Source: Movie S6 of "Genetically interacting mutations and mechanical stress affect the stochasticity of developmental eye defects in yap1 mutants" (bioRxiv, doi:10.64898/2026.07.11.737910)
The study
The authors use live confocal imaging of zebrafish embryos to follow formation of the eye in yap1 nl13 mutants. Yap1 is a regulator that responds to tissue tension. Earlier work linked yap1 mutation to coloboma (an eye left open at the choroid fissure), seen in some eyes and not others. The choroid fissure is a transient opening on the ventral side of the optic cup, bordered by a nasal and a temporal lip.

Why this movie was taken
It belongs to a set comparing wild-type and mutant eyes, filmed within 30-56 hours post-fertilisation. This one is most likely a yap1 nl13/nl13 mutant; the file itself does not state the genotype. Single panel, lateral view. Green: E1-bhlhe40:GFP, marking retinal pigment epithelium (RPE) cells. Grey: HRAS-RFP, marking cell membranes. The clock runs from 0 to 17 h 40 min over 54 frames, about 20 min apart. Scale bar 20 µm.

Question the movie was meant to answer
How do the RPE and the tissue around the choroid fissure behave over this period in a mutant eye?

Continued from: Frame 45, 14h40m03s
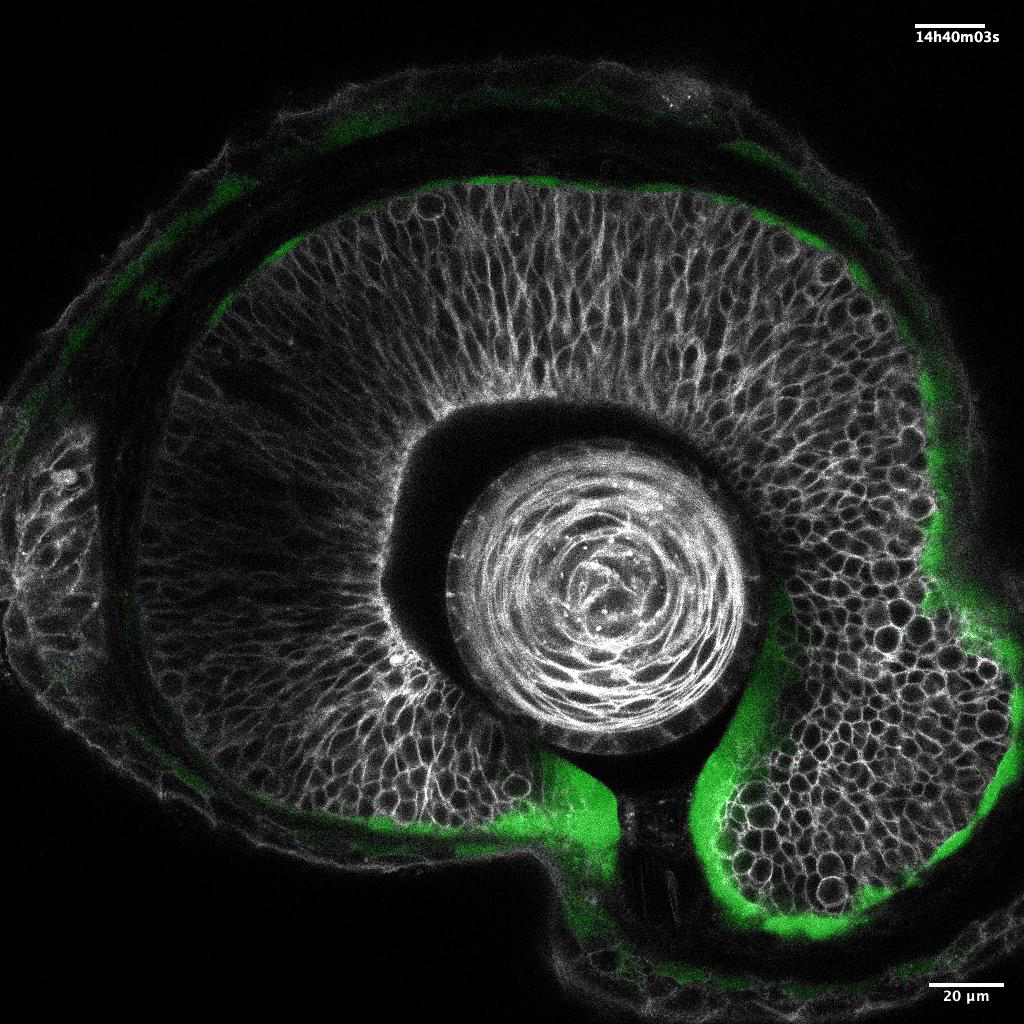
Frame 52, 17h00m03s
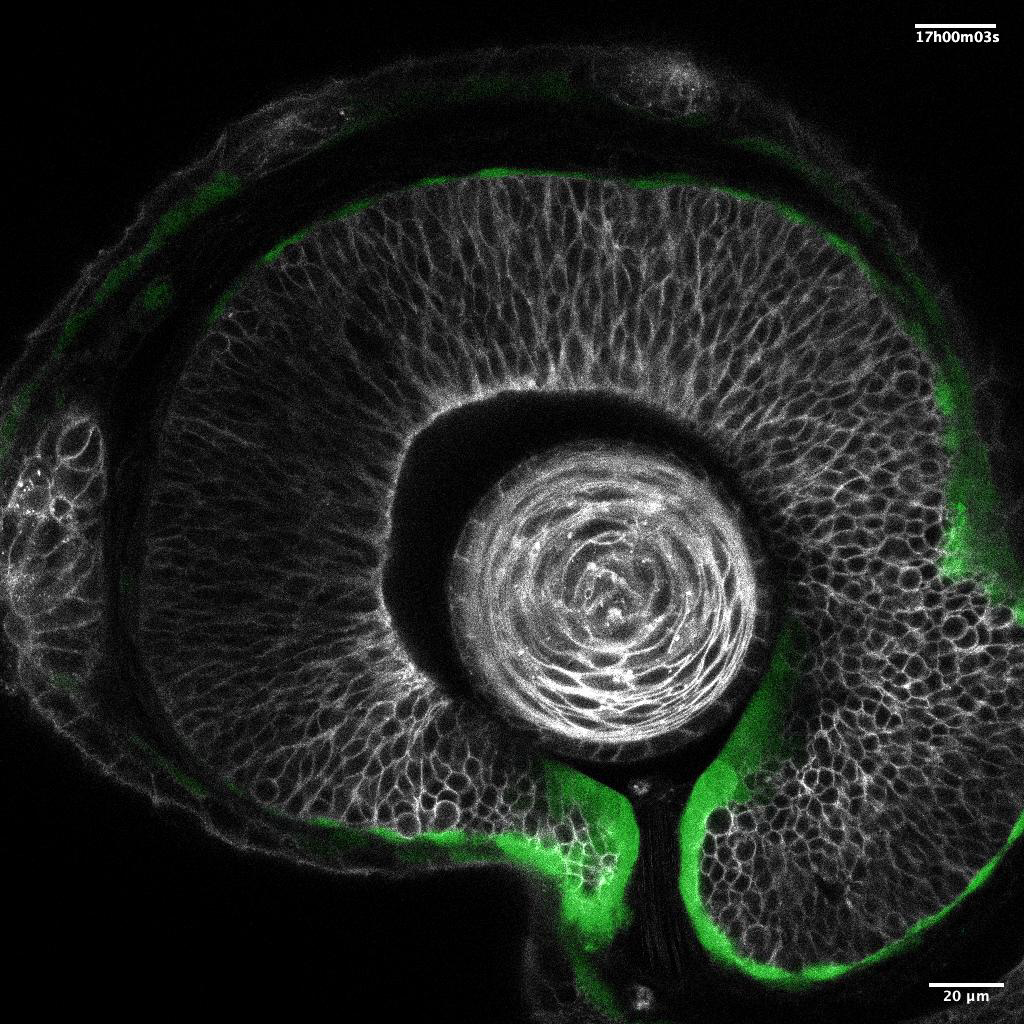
The fissure lips now make their clearest approach, narrowing from about 17–18 to 10 µm, so the earlier stall was not permanent. Most of the gain comes within 40 min, from 15h20 to 16h00, and slows afterwards. The thinner lip contributes most, advancing about 5 µm, while its partner shifts less. The thinner lip also lengthens ventrally, so the two now face each other across a long, narrow channel. They still do not touch. Fine membrane-labelled lines continue to run along this channel, and small labelled bodies, perhaps mesenchymal or vascular cells, appear at both ends of it by the end.

Inside the thinner lip, a core of small polygonal cells with little bhlhe40:GFP appears by 16h00, wrapped by reporter-positive cells. Retinal cells may be filling and pushing this lip forward, although a plane cutting deeper into it would expose the same core and narrow the apparent gap.

The thicker lip extends another 10 µm or so ventrally. Several round, probably dividing cells line its tip at 15h20, where the reporter layer looks clumped. Elongated cells occupy much of its outer part later, beneath a smoother RPE sheet. Growth alongside the fissure therefore continues even as the lips draw closer.

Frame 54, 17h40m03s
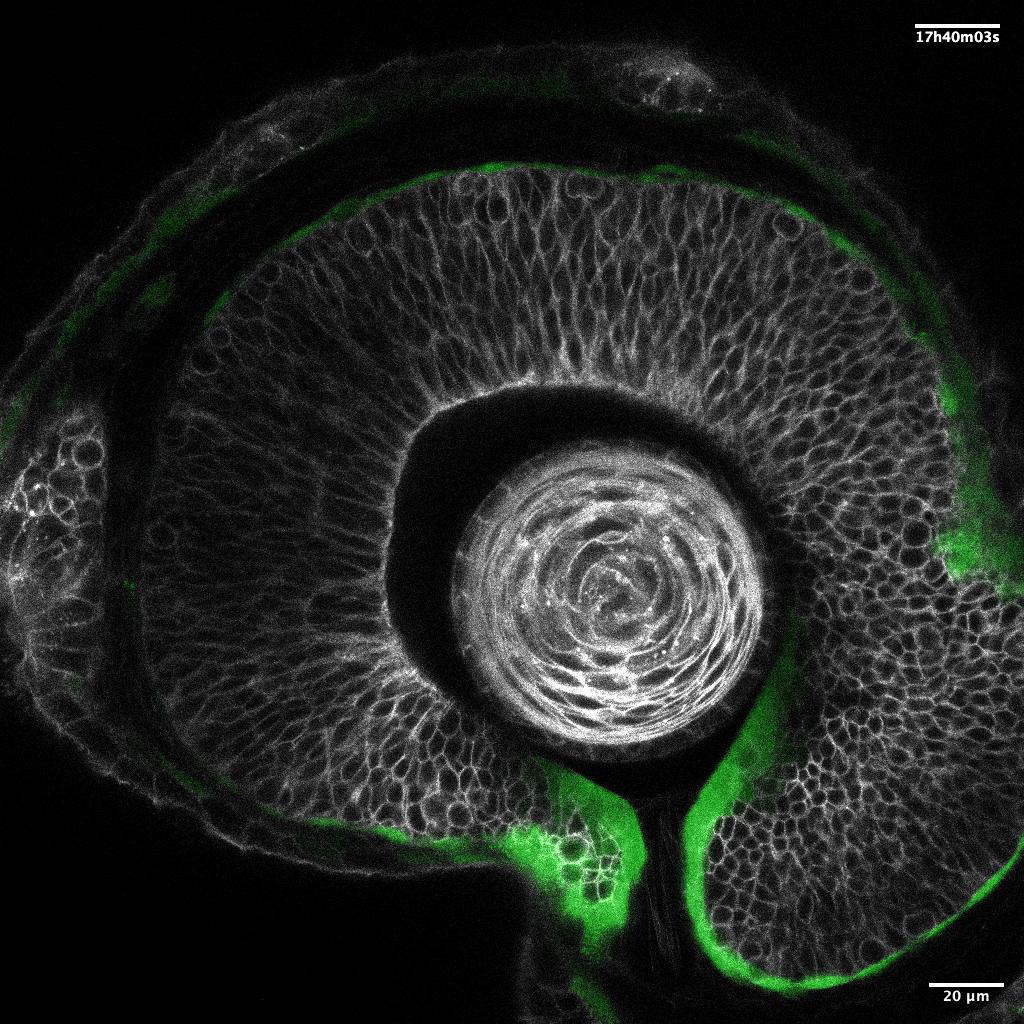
The fissure ends the movie still open. Its lips keep the late approach and stand about 9 µm apart, the narrowest of the movie, though the last step is within earlier fluctuation. The membrane-labelled bodies at the ends of the gap are gone within 20 min, so they were not an early tissue bridge; mobile mesenchymal or vascular cells are possible. Fine labelled lines still run lengthwise along the channel, so non-epithelial tissue probably still lies between the lips.

Inside the thinner lip, the polygonal core gains large, rounded cells, and some of its cells carry bhlhe40:GFP. Growth could be filling this lip, though a deeper cut remains possible. The round cell behind the thicker lip's reporter layer disappears by 17h20, and many round cells line the dorsal apical surface at the end, consistent with continued proliferation.

Reporter-positive cells line both rims, yet no epithelia join, so their presence and partial lip approach are not enough for fusion here by this time. The reporter cannot prove that these margin cells are RPE. In wild-type eyes, retina and RPE are continuous by about 60 hpf (PMC5826230), so without exact staging and other planes this could be delay rather than coloboma.

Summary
The optic cup grows and reshapes around an open choroid fissure, and the lips approach late without fusing. The neural retina is a pseudostratified epithelium with rounded, probably mitotic cells at its apical surface throughout. Reporter-positive cells wrap both rims from the start. Over the first 5 h, the dorsal RPE loses its bulges and becomes a thinner sheet, consistent with flattening, while the lips stay about 20–26 µm apart. From about 8–9 h, the thicker lip (probably temporal, as a rosette resembling the olfactory organ lies on the opposite side) expands into a large retinal lobe. Its tip moves about 45 µm farther ventrally relative to the lens by the end, at roughly 5 µm per hour, alongside the fissure. The RPE over its outer side thins and becomes beaded by 14h40, as if stretched over the growing retina. The gap narrows from about 20 to 17–18 µm by 13 h, stalls, then falls to about 11–12 µm between 15h20 and 16h00 and to about 9 µm at 17h40. The thinner lip advances most and gains a retina-like core. A shifting focal plane could account for part of the lobe, the core and the narrowing.

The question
The movie answers it partly. In this plane, bhlhe40:GFP-positive cells line both fissure margins, and RPE covers the growing lobe, so bare margins do not explain the opening (00h00, 11h20, 17h40). The reporter also marks ciliary marginal zone (PMC8530511), so RPE identity at the lips is not shown; in other yap1 mutants, also lacking one wwtr1 copy, fissure cells lose RPE factors and take retinal fates (PMC13015408). RPE along the flank opposite the thicker lip stays faint, which could reflect sparse cells, weak reporter or depth. The lips stall for hours, remodel and then approach, but no epithelial bridge forms (04h40, 14h40, 17h40). In the paper's companion movie that is most likely wild type (Movie S5), the lips start only a few micrometres apart and meet after about 11 h without such a lobe. In the other likely mutant (Movie S7), a similar ventral lobe forms and the fissure is still open in the filmed plane at the end. That makes the lobe unlikely to be a quirk of one plane. The genotypes are not written in the files, and the likely wild type was not matched for starting gap, so Yap1 loss as the cause, and delay versus coloboma, remain unproven.

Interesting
1. The lips grow unequally. The thicker lip extends mainly ventrally, so growth may be poorly directed toward closure, or this may be normal growth cut obliquely. Confidence is moderate for the asymmetry, which recurs in Movie S7, and low for the cause. Tracking nuclei in 3D in mutants and siblings, with local division blocked, would test it.

2. The retina's basal surface facing the lens brightens with HRAS-RFP first on the probably nasal side, by about 02h20, then spreads dorsally by about 09h20–11h20. The lens–retina space widens over the same sector, from about 5 to 20 µm by the end. Axons or endfeet of early ganglion cells could produce the brightening, because zebrafish retinal neurogenesis starts ventronasally and spreads in a wave (PMC4852494). The widening could reflect vitreous expansion, lens displacement or a changing plane. Confidence is high for the changes and low for their origin. An atoh7 or isl2b reporter and 3D lens–retina measurements would help.

3. Reporter-positive cells line the fissure-facing sides of both lips, and fine membrane-labelled lines run along the channel between them from 13h40 to the end. Any contact here would begin between GFP-positive cells, and retained mesenchyme, vessel or basement membrane might keep them apart. Confidence is high for the positions and low for the effect. Laminin and vessel staining, RPE, marginal-zone and retinal fate markers, and later imaging of the same eyes would test this.

